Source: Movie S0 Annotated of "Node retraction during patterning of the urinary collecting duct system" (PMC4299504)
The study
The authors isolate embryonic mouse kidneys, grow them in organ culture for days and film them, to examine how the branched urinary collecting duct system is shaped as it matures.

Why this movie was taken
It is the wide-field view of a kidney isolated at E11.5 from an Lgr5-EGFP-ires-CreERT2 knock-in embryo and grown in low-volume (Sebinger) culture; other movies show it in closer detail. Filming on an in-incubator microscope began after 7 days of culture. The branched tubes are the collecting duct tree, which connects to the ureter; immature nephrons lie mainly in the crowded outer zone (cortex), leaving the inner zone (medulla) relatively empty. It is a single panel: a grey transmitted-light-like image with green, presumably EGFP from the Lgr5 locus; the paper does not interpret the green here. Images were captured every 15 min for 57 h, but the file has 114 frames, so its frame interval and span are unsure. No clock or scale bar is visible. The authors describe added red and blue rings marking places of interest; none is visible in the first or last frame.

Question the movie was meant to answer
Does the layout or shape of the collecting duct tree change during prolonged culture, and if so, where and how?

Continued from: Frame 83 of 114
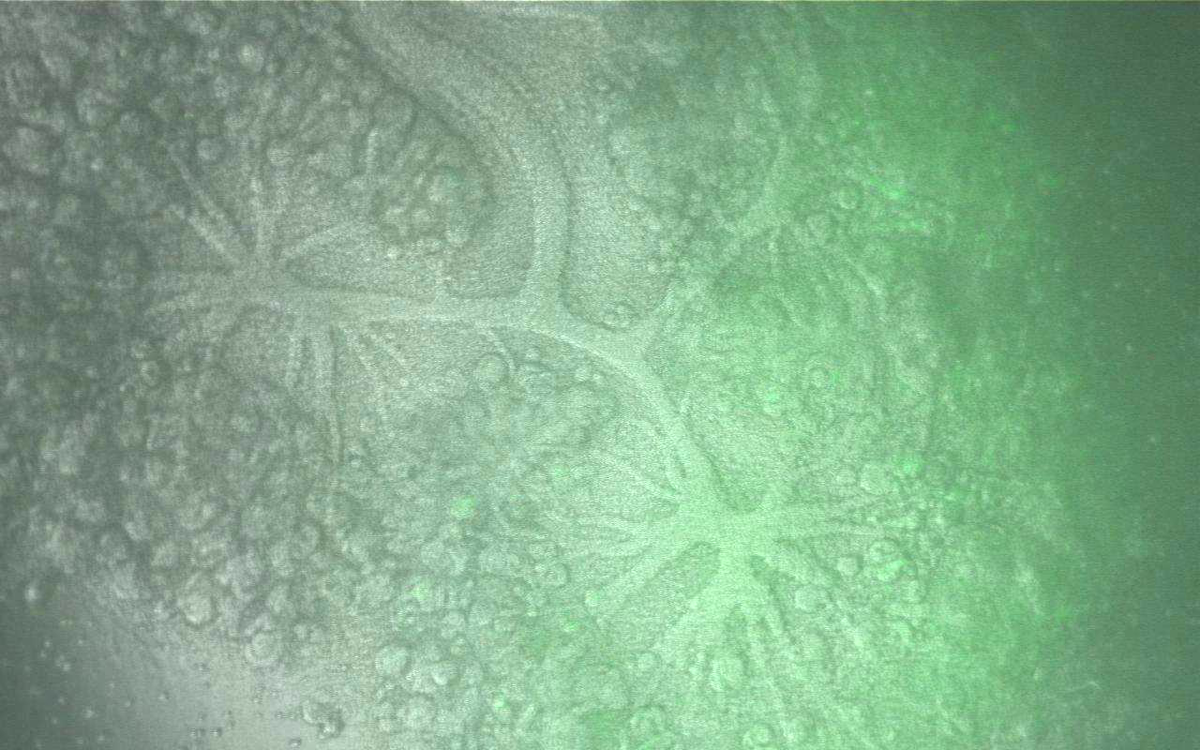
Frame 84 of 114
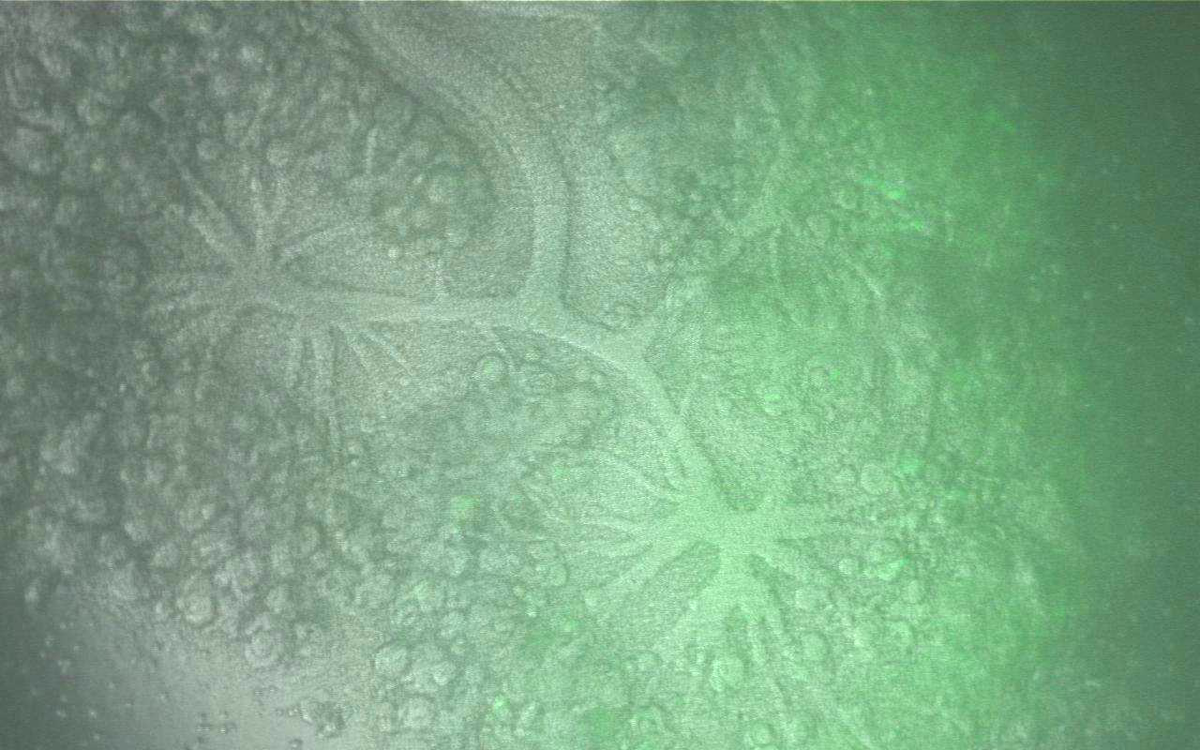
The collecting duct epithelium does not visibly remodel between these two consecutive frames. The ureter's fork, both arms and the ducts radiating from each node stay in place. At the lower node, the stromal wedge beside the outward trunk keeps its dark inner pocket but loses much of its outer edge. Meanwhile, the slender curved ducts on the node's inner side become sharper. Ducts are unlikely to fuse or form within one frame when earlier changes took many, and a similar loss of outline has reversed before, so a different focal depth through the tissue is the better explanation. The wedge's apparent shape in any single frame is therefore weak evidence for or against merging at duct bases.

The side-tree pair and the other Lgr5-EGFP clusters in the cortex keep their positions, with only slight differences in brightness. Their cells show no clear movement or reporter loss, and one frame is too short to reveal a fall in Lgr5 expression if EGFP is stable.

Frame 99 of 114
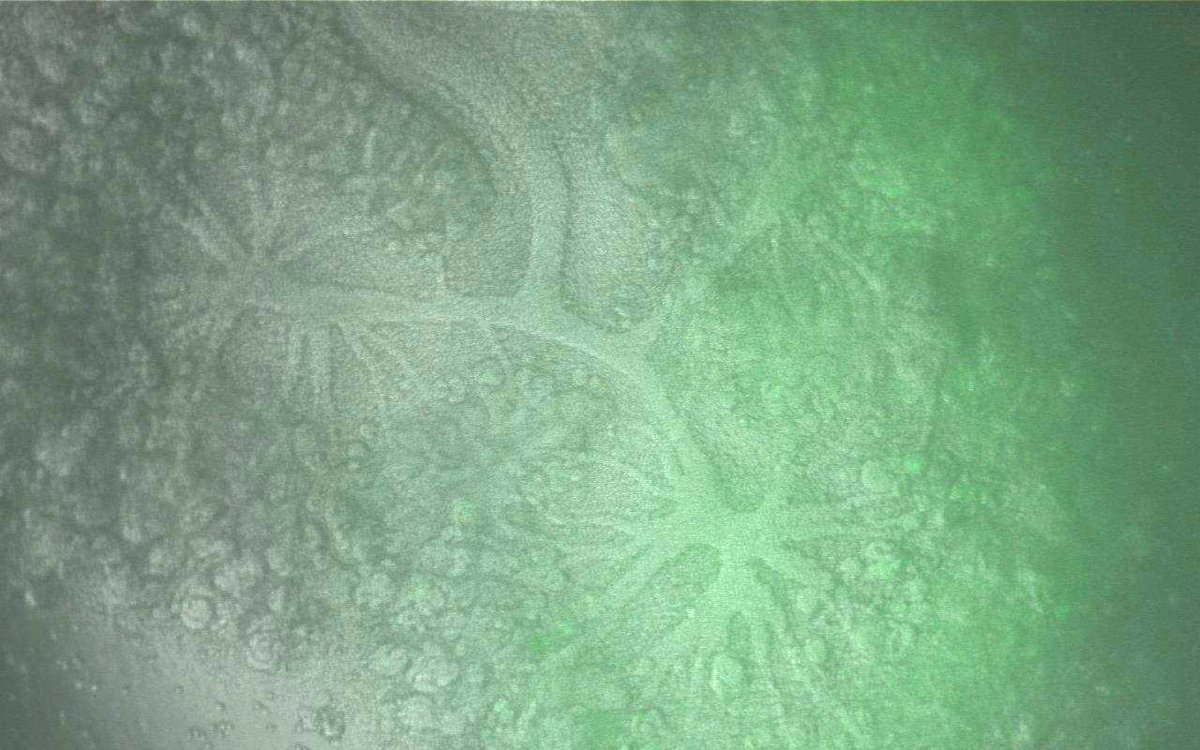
The collecting duct epithelium keeps its plan over these 15 frames, with the ureter's fork, both arms and the ducts radiating from each node holding position. At the ureter-side node, the outward fork is opening from a Y toward a V. Its daughters spread apart and their crotch lies slightly nearer the node, so the shared stalk is still shortening slowly. The arm draining this node is about a third wider beside it than at the start, which fits girth increasing downstream of a retracting branch point.

At the lower node, the stromal wedge beside the outward trunk regains a clear outline after its softening in the previous note. The neighbouring ducts have therefore not joined along its length, and the pocket beside the incoming arm also stays open. The trunk's own fork shows no movement toward the ureter, so retraction does not affect every junction equally.

Lgr5-EGFP declines locally. The side-tree pair fades almost from view, and the isolated patch between the nodes weakens, while small patches beyond the lower node persist. Continuing shutdown of Lgr5 in some nephron segments could explain this, but the side tree blurs at the same time, so focus and bleaching remain possible. The rounded cortical bodies stay in place, giving no sign of widespread collapse.

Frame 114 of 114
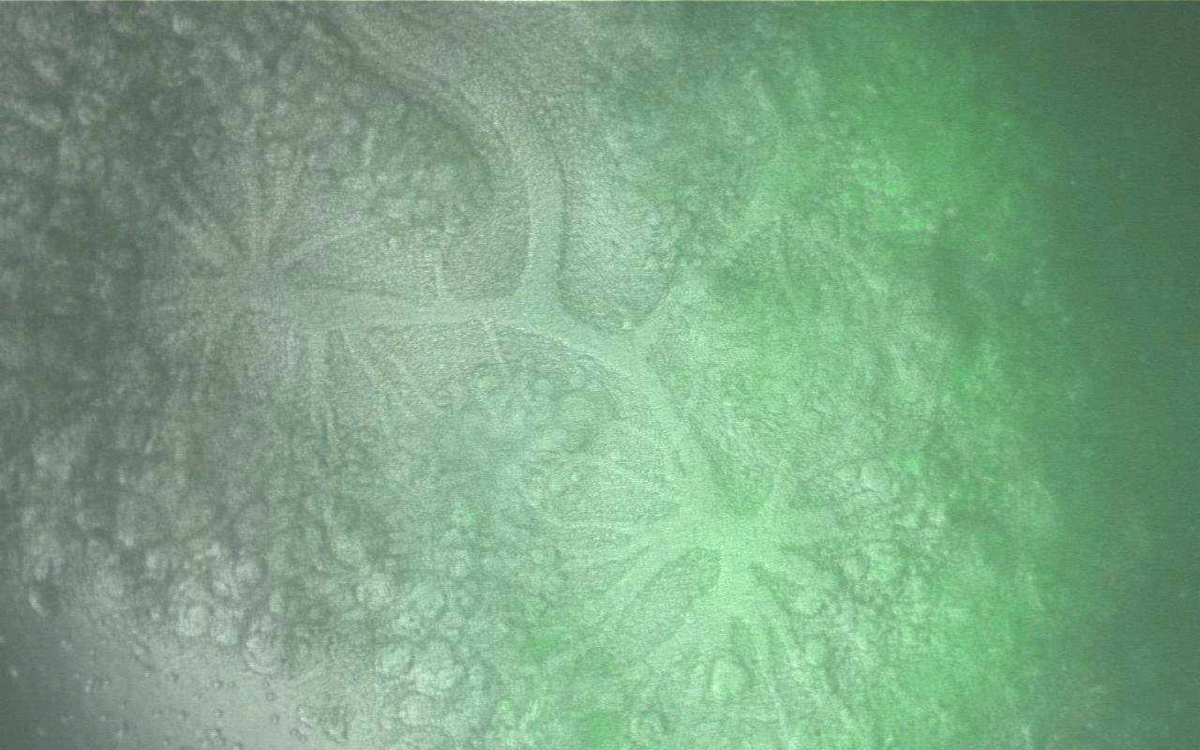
The collecting duct epithelium ends the movie with its plan intact: the ureter's fork, both arms and the ducts radiating from each node hold their places. At the ureter-side node, the outward duct that began as one long stalk with a distant fork now leaves the node as a broad V. Its shared stalk is roughly half its first length, although its base has barely moved. The branch point has retracted toward the ureter, so two ducts leave almost from the node itself. This could build radiating nodes without new branching. How cells rearrange to do it is not resolved.

At the lower node, the stromal wedges beside the incoming arm and the outward trunk stay open, so neighbouring ducts have not fused along their length. The slit between the incoming arm and the duct beside it is shorter than at the start, perhaps a second retraction. The outward trunk's fork sits slightly farther from the ureter on a wider trunk, so there widening or basal merging fits better.

The isolated Lgr5-EGFP patch between the nodes is almost lost, while patches beyond the lower node flicker, weaken slightly and stay in place. Gradual Lgr5 shutdown remains plausible, though focus and bleaching are not excluded. The rounded cortical bodies persist, showing no widespread collapse.

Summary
The collecting duct epithelium drains the nephrons through a tree made earlier by ureteric bud branching. After a week in culture, this kidney keeps that tree's plan. The ureter, its fork and both main arms hold from frame 1 to 114, about 57 h (30 min per frame) if the file spans the full recording, and I see no convincing new branches.

The nodes, where several ducts meet, change slowly. At the ureter-side node, one outward duct turns from a long stalk with a distant fork into a Y by about frame 42 and a V by the end, as its crotch moves toward the node and the stalk shortens to roughly half. The arm beside this node widens by about a third. At the lower node, the outward trunk also widens, and the stromal space beside the incoming arm narrows from a broad, rounded shape toward a V by frames 72–83 (roughly 36–41 h on the same assumption).

In the cortex, Lgr5-EGFP clusters fade unevenly. About half of the bright ones lose most of their signal by frame 42, and nearly all are faint by frame 114. Rounded bodies at the EGFP-rich margin also lose definition, so "no collapse" applies less securely there.

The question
Yes, the layout changes locally. The large-scale plan stays stable, but at least one branch point retracts toward the ureter, turning a Y-shaped fork into a V, and ducts beside the nodes gain girth. The ureter-side fork in frames 1, 42, 75 and 114 is the best evidence, because its crotch moves while the stalk's base does not and the trend continues through changes of focus. Narrowing of the slit beside the incoming arm at the lower node may be another case. Retraction is not universal: the lower node's outward trunk widens while its fork shifts slightly away from the ureter, which fits widening or basal merging better. The mechanism is not shown. Stalk cells could pass into the daughters or into the duct below, or be lost.

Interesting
First, remodelling is local. Two short, thin side ducts on the arm toward the ureter-side node keep their attachment points from frame 1 to 114, moving only with the arm, and that arm widens near the node but not nearer the ureter. I am fairly sure of the pattern, less sure why. Sparse membrane labelling of duct cells with confocal tracking would compare both junction types and show where stalk cells go.

Second, Lgr5-EGFP fades unevenly, with some clusters outlasting their neighbours. Nephron segments may switch off Lgr5 at different times; in cultured kidneys Lgr5-EGFP marks part of the distal nephron (PMC4337611). I am sure of the fading, unsure of its cause. Timed Lgr5 RNA staining, segment markers and unilluminated controls would separate shutdown from bleaching.

Third, the two margins differ. Rounded bodies near the ureter-side node spread outward by about one body diameter, whereas those at the EGFP-rich margin become indistinct between frames 1 and 42, as nearby clusters fade. Local cell death or tissue flattening could cause the blurring, but focus is a strong alternative. Z-stacks with caspase-3 staining and nephron markers would test this.

